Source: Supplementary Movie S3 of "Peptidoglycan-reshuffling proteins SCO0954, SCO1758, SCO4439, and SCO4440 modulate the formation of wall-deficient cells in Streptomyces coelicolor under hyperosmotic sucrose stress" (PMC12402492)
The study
The authors examine how certain genes relate to peptidoglycan composition and to round, wall-deficient cells and extracellular vesicles in the filamentous bacterium S. coelicolor. They use mutant and overexpressing strains, microscopy and chemical analysis of the cell wall.

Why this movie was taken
It is one of three time-lapses, one per strain, following live cultures on high sucrose. This strain is sco4439/40::Tn5062, a transposon mutant not expressing sco4439 (a D-Ala-D-Ala carboxypeptidase) or sco4440 (a GOLPH3-like protein). It grows on solid GYM medium with 0.64 M sucrose; filming starts from a 48-hour culture. Left: confocal fluorescence of SYTO-9 (green, DNA stain). Right: the same field in transmitted light (the matching figure says phase contrast). One image every 13 min; the printed clock (hours:minutes) runs from 00:00 to 08:01. Scale bar 8 µm.

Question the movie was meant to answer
What happens over time to the hyphae and to any round cells or vesicles in this mutant under high sucrose?

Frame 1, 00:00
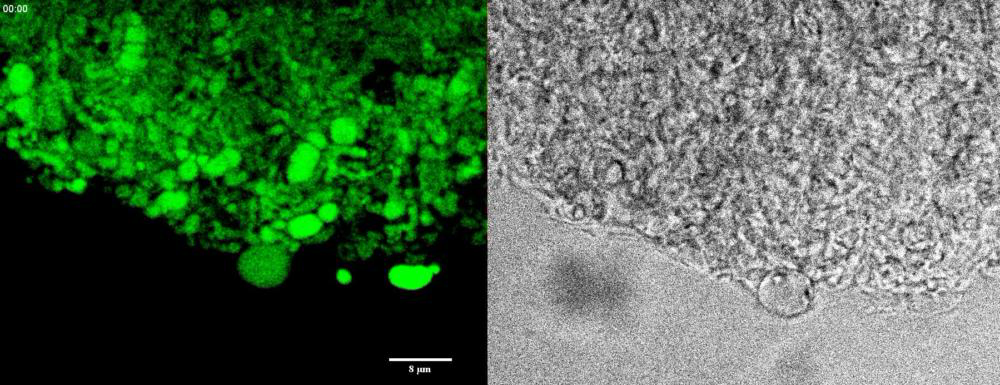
Streptomyces coelicolor grows as branching hyphae about 1 µm wide, multigenomic tubes that extend at their tips, where new peptidoglycan is inserted. The crosslinked wall keeps them cylindrical against turgor. In other work, high sucrose leads some filamentous actinomycetes to release wall-deficient cells, which the sucrose protects from bursting. A D-Ala-D-Ala carboxypeptidase trims the terminal D-Ala from stem peptides, limiting the donors available for crosslinking. GOLPH3 proteins in eukaryotes bind PI4P and help form vesicles at the Golgi, so SCO4440 may act on membranes, though that is a guess here. This mutant expresses neither, and the movie asks whether its hyphae keep their form or yield round cells and vesicles.

After 48 hours, the colony margin already mixes both forms. Thin, moderately stained hyphae mesh together, and among them lie round to oval bodies several times wider, some paired or in short rows as if formed from swollen hyphal segments. Most stain strongly with SYTO-9, so they are rich in nucleic acid rather than empty. A sphere nearly 7 µm across protrudes from the edge, with a thin boundary and a weaker, even stain, suggesting dilute contents and probably little or no rigid wall. A single frame cannot show how they arose or whether they are viable.

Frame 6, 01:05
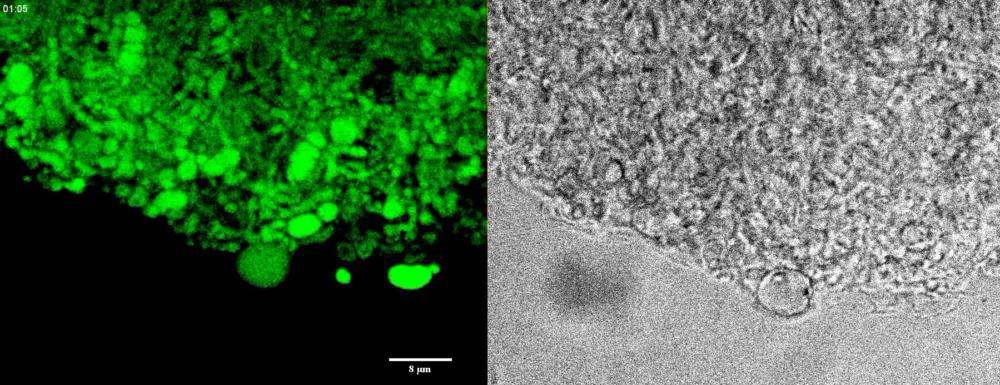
The colony margin is essentially static over this hour: no hyphal tip advances beyond the edge, and no cell visibly swells, divides, bursts or is released. Actively growing *Streptomyces* tips typically extend several micrometres per hour, so these margin hyphae have probably stopped or slowed greatly. Age, osmotic stress, or the dye and illumination could each explain that, and this movie alone cannot tie it to the mutation.

The mat as a whole gains about a tenth in SYTO-9 signal. Dye is probably still soaking into the dense hyphae, so this brightening need not mean new DNA.

The large sphere keeps its diameter and its weak, even stain, so its boundary is holding in its contents. Water entry and loss are probably nearly balanced by the sucrose outside, and it shows no net surface growth. The strongly stained round bodies also hold their shape, so they were made before filming and are not fast-turnover intermediates; the brightest saturate the image, which would hide a modest loss of stain. Small ring-like bodies beside the sphere look clearer now, but a slight focus shift could account for that.

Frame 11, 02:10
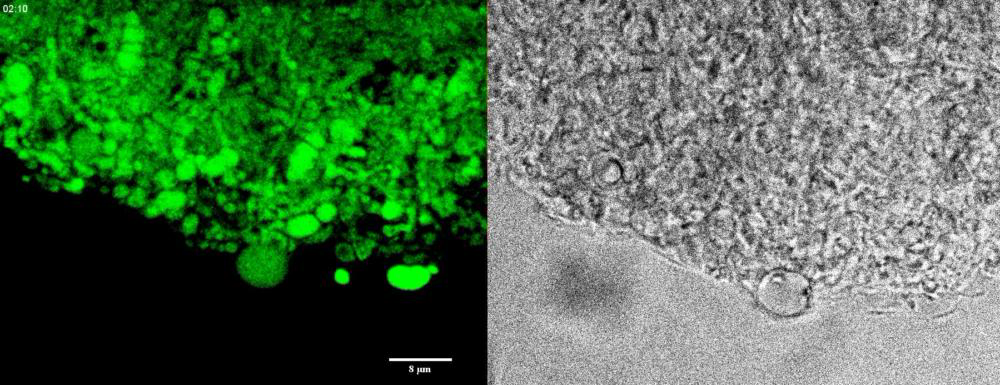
The mutant's colony margin stays arrested for a second hour: no hyphal tip crosses the edge, and no round cell visibly divides, buds, bursts or is newly extruded. With no growth after more than two hours, a brief pause at the start of filming becomes a less likely explanation. The cells may be dormant, stressed or dead, and SYTO-9 alone cannot tell these apart because it enters both live and dead bacteria.

The large sphere keeps its width of about 6.5 µm and its weak, even stain, so its envelope has neither ruptured nor visibly gained surface. One round cell inside the mat gradually loses some brightness and its crisp outline, while the paired bodies nearby stay strongly stained. It could be losing nucleic acid or dye through a leaky membrane, but a slow focus drift is at least as likely, since a ring-like body elsewhere at the margin sharpens in transmitted light over the same hour.

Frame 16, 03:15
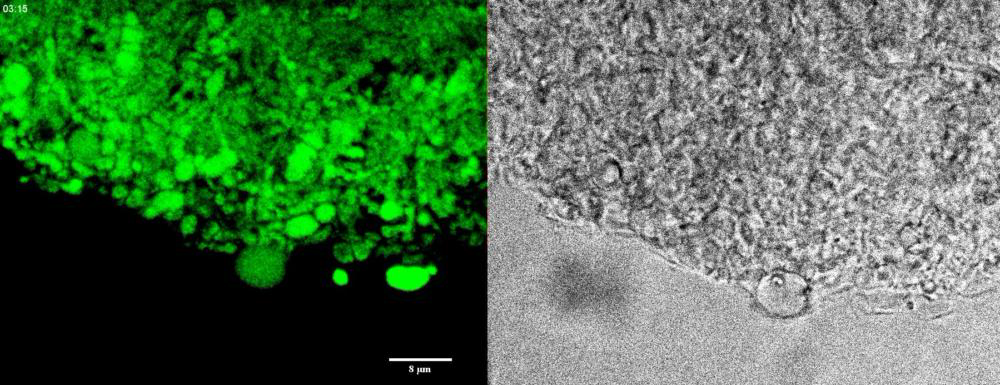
The mutant's margin remains arrested into a fourth hour: no hypha advances past the edge, and no round body visibly divides, fuses, buds or bursts. The strongly stained round cells keep their places and SYTO-9 signal, so they are holding their nucleic acid without turning back into hyphae. A diffuse round cell beside the paired bodies shows no clear further fading, which gives little support to continuing leakage.

The large sphere also persists. It may be a few tenths of a micrometre narrower, but that is close to the uncertainty in its outline, and its weak, even stain neither drains away nor concentrates, so its membrane probably remains a working barrier. In transmitted light, a small rounded body within its outline now looks more ring-like. It could be an internal vesicle, as wall-deficient bacteria can contain, but it has no distinct SYTO-9 signal, and a small focus change or something lying above or below the sphere would look similar.

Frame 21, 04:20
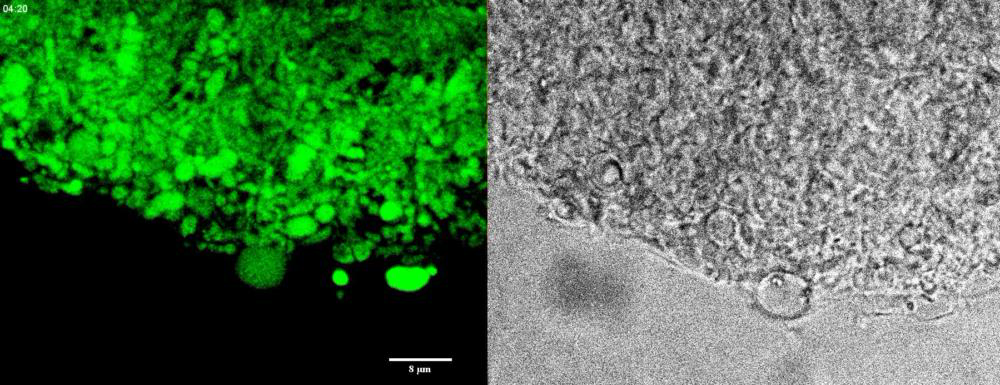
The mutant's colony margin stays arrested past four hours: no hypha extends beyond the edge, and the strongly stained round bodies, including the paired cells, keep their shape, place and SYTO-9 signal. The large sphere is still about 6 µm wide. Its dilute stain is slightly weaker, by just under a tenth over the hour, but it has not burst or collapsed, so sucrose is probably still balancing it osmotically.

One possible novelty is a faint SYTO-9-positive speck, about 1 µm across or less, just outside the small bright round cell beyond the margin. It could be a vesicle or fragment carrying nucleic acid, but it appears only at the end of the interval and no bud or neck precedes it, so a drifting particle is equally possible.

Within the mat, a round body about 4 µm wide gains a clearer outline in transmitted light, and a weak SYTO-9 disc begins to show at the same place, where the signal rises by more than half over the hour. It may be a dilute, wall-deficient cell coming into focus; swelling cannot be excluded.

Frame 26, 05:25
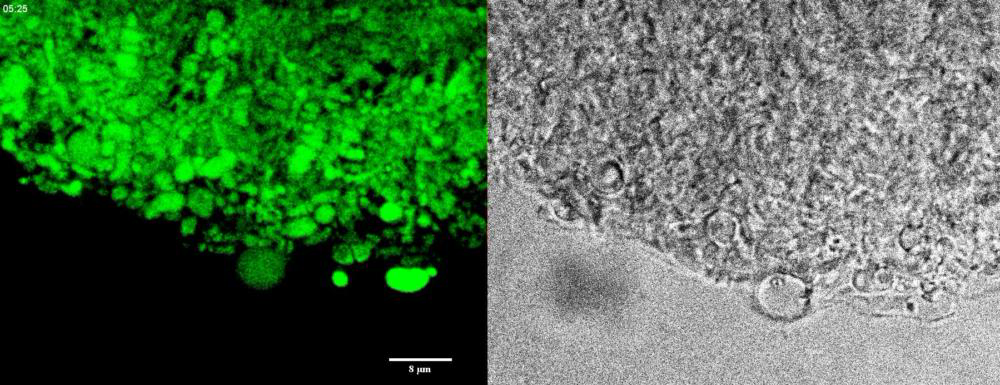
The mutant's colony margin still shows no growth past five hours, with no hyphal tip advancing and no round cell visibly budding, dividing or bursting. What emerges is clearer evidence for dilute round cells. The roughly 4 µm body in the mat, whose weak SYTO-9 disc was just appearing, now stains about a third more strongly and fills its transmitted-light outline. It therefore probably holds thin, nucleic acid-containing cytoplasm, like the large sphere, rather than being an empty shell.

Other bodies go the opposite way. The large oval of the pair beside the sphere, steady until now, begins to lose stain, and so does a bright body near the edge, while a stain-free gap farther along the margin nearly doubles in area. Gains deep in the mat with losses at its edge suggest that the optical plane is shifting through the colony, although leakage from some cells is possible.

The weakly stained cluster near the margin keeps the dark cleft between its lobes, and rings sharpen at the matching place in transmitted light. The lobes could be adjoining cells or a partitioned one; because the cleft and overall shape barely change, no active division is evident.

The large sphere has about an eighth less stain and its stained disc is slightly narrower, while its outline in transmitted light does not shrink. The speck noted at 04:20 disappeared by the next image, which favours a passing particle over a newly formed vesicle.

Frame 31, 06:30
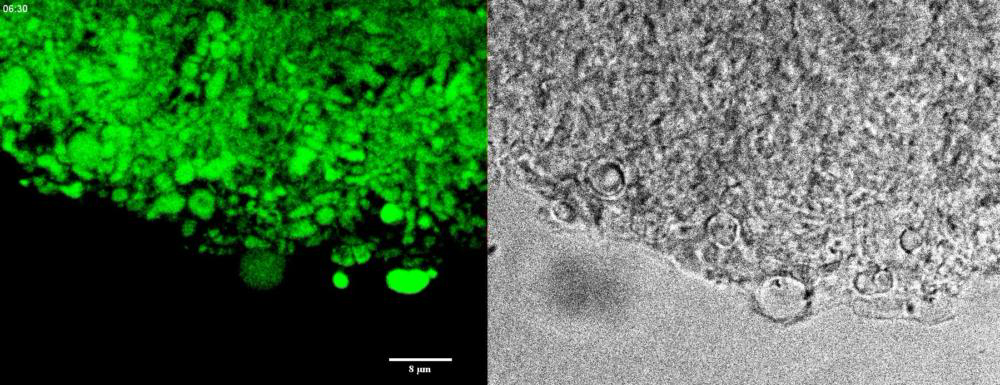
The mutant's colony margin remains arrested beyond six hours: no hypha advances past the edge, and no round cell visibly buds, divides or bursts. In the roughly 4 µm round body in the mat, SYTO-9 signal gradually goes from a diffuse disc to a defined one with a brighter periphery and dimmer centre. Its nucleic acid-containing cytoplasm may therefore surround an internal vesicle or dilute region, as can happen in wall-deficient cells. A second round cell farther along the margin shows two nested contours in transmitted light, the outer about 5 µm wide. That outer contour was faintly present earlier at nearly the same size, so it is sharpening rather than the cell swelling.

Meanwhile several edge bodies keep fading. The oval beside the sphere loses about a tenth of its signal, another bright body near the edge about a fifth, and the stain-free gap widens to about 9 µm². Slow movement of the optical plane would reveal deeper cells and lose edge cells together, so neither change need mean that the cells are reorganising.

The lobed cluster keeps its cleft without separating. The large sphere stays intact, but it loses about a fifth of its stain and its stained disc narrows from about 5.6 to 5.1 µm, while its transmitted-light outline holds. That pattern fits a slice nearer its pole; slow loss of contents could add to it, but its envelope has not visibly failed.

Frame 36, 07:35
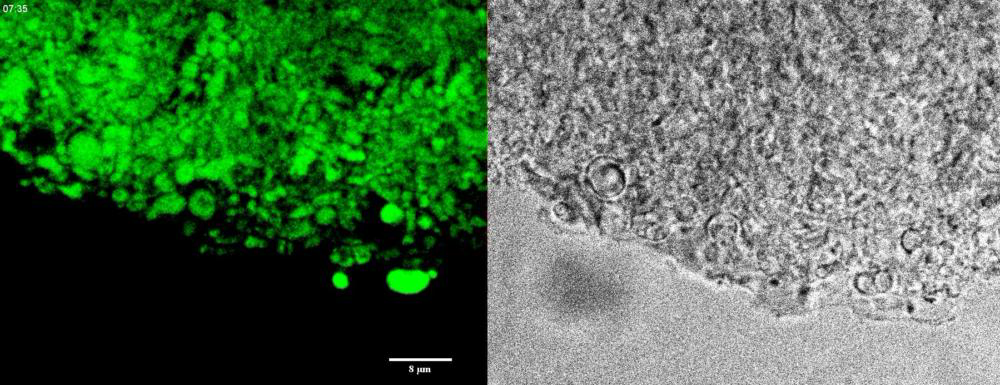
The large sphere at the margin finally fails, the first abrupt event in this movie. Its outline in transmitted light stays round and about 6 to 7 µm wide until 07:09, although its SYTO-9 stain has been declining and is by then about half its starting level, in a stained disc of about 4.8 µm. By 07:22 the stain is gone and the outline has collapsed to a low, irregular residue. Neighbouring round cells keep their place and sharpness across that step, so the slow focus drift cannot explain it.

Detachment is possible, but two dense granules that had sat at the sphere's edge stay where they were, one of them the small body seen earlier within its outline. This favours lysis: its membrane probably ruptured and its dilute contents dispersed within one 13-minute interval. No empty round shell remains, which fits a cell with little or no rigid wall.

The sphere does not visibly swell beforehand, so simple osmotic inflation has no direct support. The earlier fading could include slow leakage through a weakening membrane, but drift of the optical plane would also dim and narrow it. Ageing, light or dye damage could be responsible, and one lysis cannot be tied to the missing SCO4439 or SCO4440.

The brightest bodies beyond the margin and the lobed cluster survive, the oval formerly beside the sphere is still fading, and no hypha advances past the edge.

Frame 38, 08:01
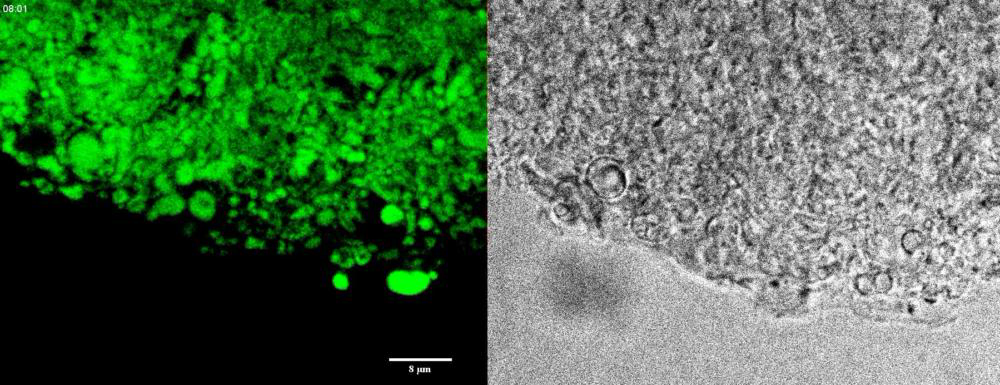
The mutant's colony margin shows no further abrupt event after the single lysis. The lost sphere leaves only its low residue and two dense granules, with no SYTO-9 signal returning and no round outline re-forming by 08:01. That persistence supports irreversible rupture over a brief focus excursion, though detachment is still not fully excluded.

The failure does not spread. The brightest bodies beyond the margin, the lobed cluster and the round cell with a brighter periphery and dimmer centre all remain, so no comparable envelope failure is seen there. Since these neighbours share the same medium, a sudden general osmotic shock is unlikely, and a weakness particular to that sphere is more probable. The oval near the lost sphere keeps fading, by about a fifth in these 26 minutes, but gradually rather than all at once; it may be leaving the optical plane or slowly losing nucleic acid or dye.

Over eight hours, many of this mutant's round cells persist without clear growth, division or reversion to hyphae, others near the edge fade, and no vesicle release is convincingly seen. Those visible at 00:00 formed before filming. Whether they are dormant or dead, and whether losing SCO4439 or SCO4440 affects their stability, needs viability tests and comparison with the other strains.

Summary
*Streptomyces* hyphae are walled tubes that extend at their tips. If the wall is lost or weakened, cytoplasm can round up, and external sucrose then protects the membrane from bursting. This SCO4439/SCO4440-deficient mutant already has round cells among its hyphae at 00:00, some intensely stained with SYTO-9 and others, including a 6–7 µm marginal sphere, dilute. No hypha visibly advances past the edge over eight hours.

The mat's overall SYTO-9 signal rises by about a third over the first five hours, probably as dye enters. The dilute sphere instead fades to about half its initial stain, and its stained disc narrows from about 6.2 to 4.8 µm, while its transmitted-light outline does not shrink. Its stain and outline then vanish between 07:09 and 07:22, most likely by lysis, leaving an irregular residue and two dense granules. Some bright bodies persist, but several near the edge, including an oval beside the sphere, fade substantially after about 04:20, and a stain-free gap near the margin widens from about 1.5 to 13 µm². Deeper round cells sharpen over the same hours. Slow drift of the optical plane explains much of this, so slow changes in the round population cannot be read with confidence.

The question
The movie answers partly. The hyphae at the margin neither advance visibly nor visibly convert into round cells. In a companion time-lapse of another strain, matched by file order to SCO1760::Tn5, a hypha balloons into a round body between 00:52 and 01:18, so this sampling can catch such a conversion when it is in view. Here the round cells at 00:00 formed earlier, and many remain at 08:01. The large dilute sphere persists through 07:09 and is gone by 07:22, showing that such a cell can last for hours and then fail abruptly. No division, budding, clear enlargement or reversion to hyphae is seen. That would fit non-dividing S-cells better than L-forms, but in related cultures only 3 of 137 wall-deficient cells divided (PMC13238533), so this small field cannot decide. Vesicle release is not convincingly shown; the speck at 04:20 was present in one image only. The wild type is reported not to form wall-deficient cells on this medium (PMC13238533), but no wild-type movie is available here, so the movie itself cannot show what SCO4439 or SCO4440 contributes, nor whether the round cells are viable.

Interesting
First, one round cell near the margin acquires crisp nested contours in transmitted light and a clearer SYTO-9 disc by 06:30–08:01. Its outer contour, about 5 µm wide, is faintly present in the early images at nearly the same size, so the apparent widening is mostly a cell coming into focus. Real growth of a few tenths of a micrometre cannot be excluded. Z-stacks with a membrane dye would measure its volume and show whether the inner ring is an envelope or an optical fringe; a fluorescent D-amino acid would test for new peptidoglycan.

Second, round cells differ greatly in SYTO-9 intensity. This is clear, but the cause is not: chromosome content, dilution or dye permeability are possible, and the brightest bodies saturate the image. Fixed-cell DNA staining, propidium iodide and a cytoplasmic reporter would separate these.

Third, the dilute sphere lyses without visible prior swelling while its neighbours survive, suggesting local membrane weakness. Its long fading could be slow leakage before rupture or a drifting optical slice; focus-locked stacks would tell these apart. Confidence in lysis is fairly high, in the cause low. Varying light, dye and sucrose across many spheres, including the parent and complemented strains, would test it.

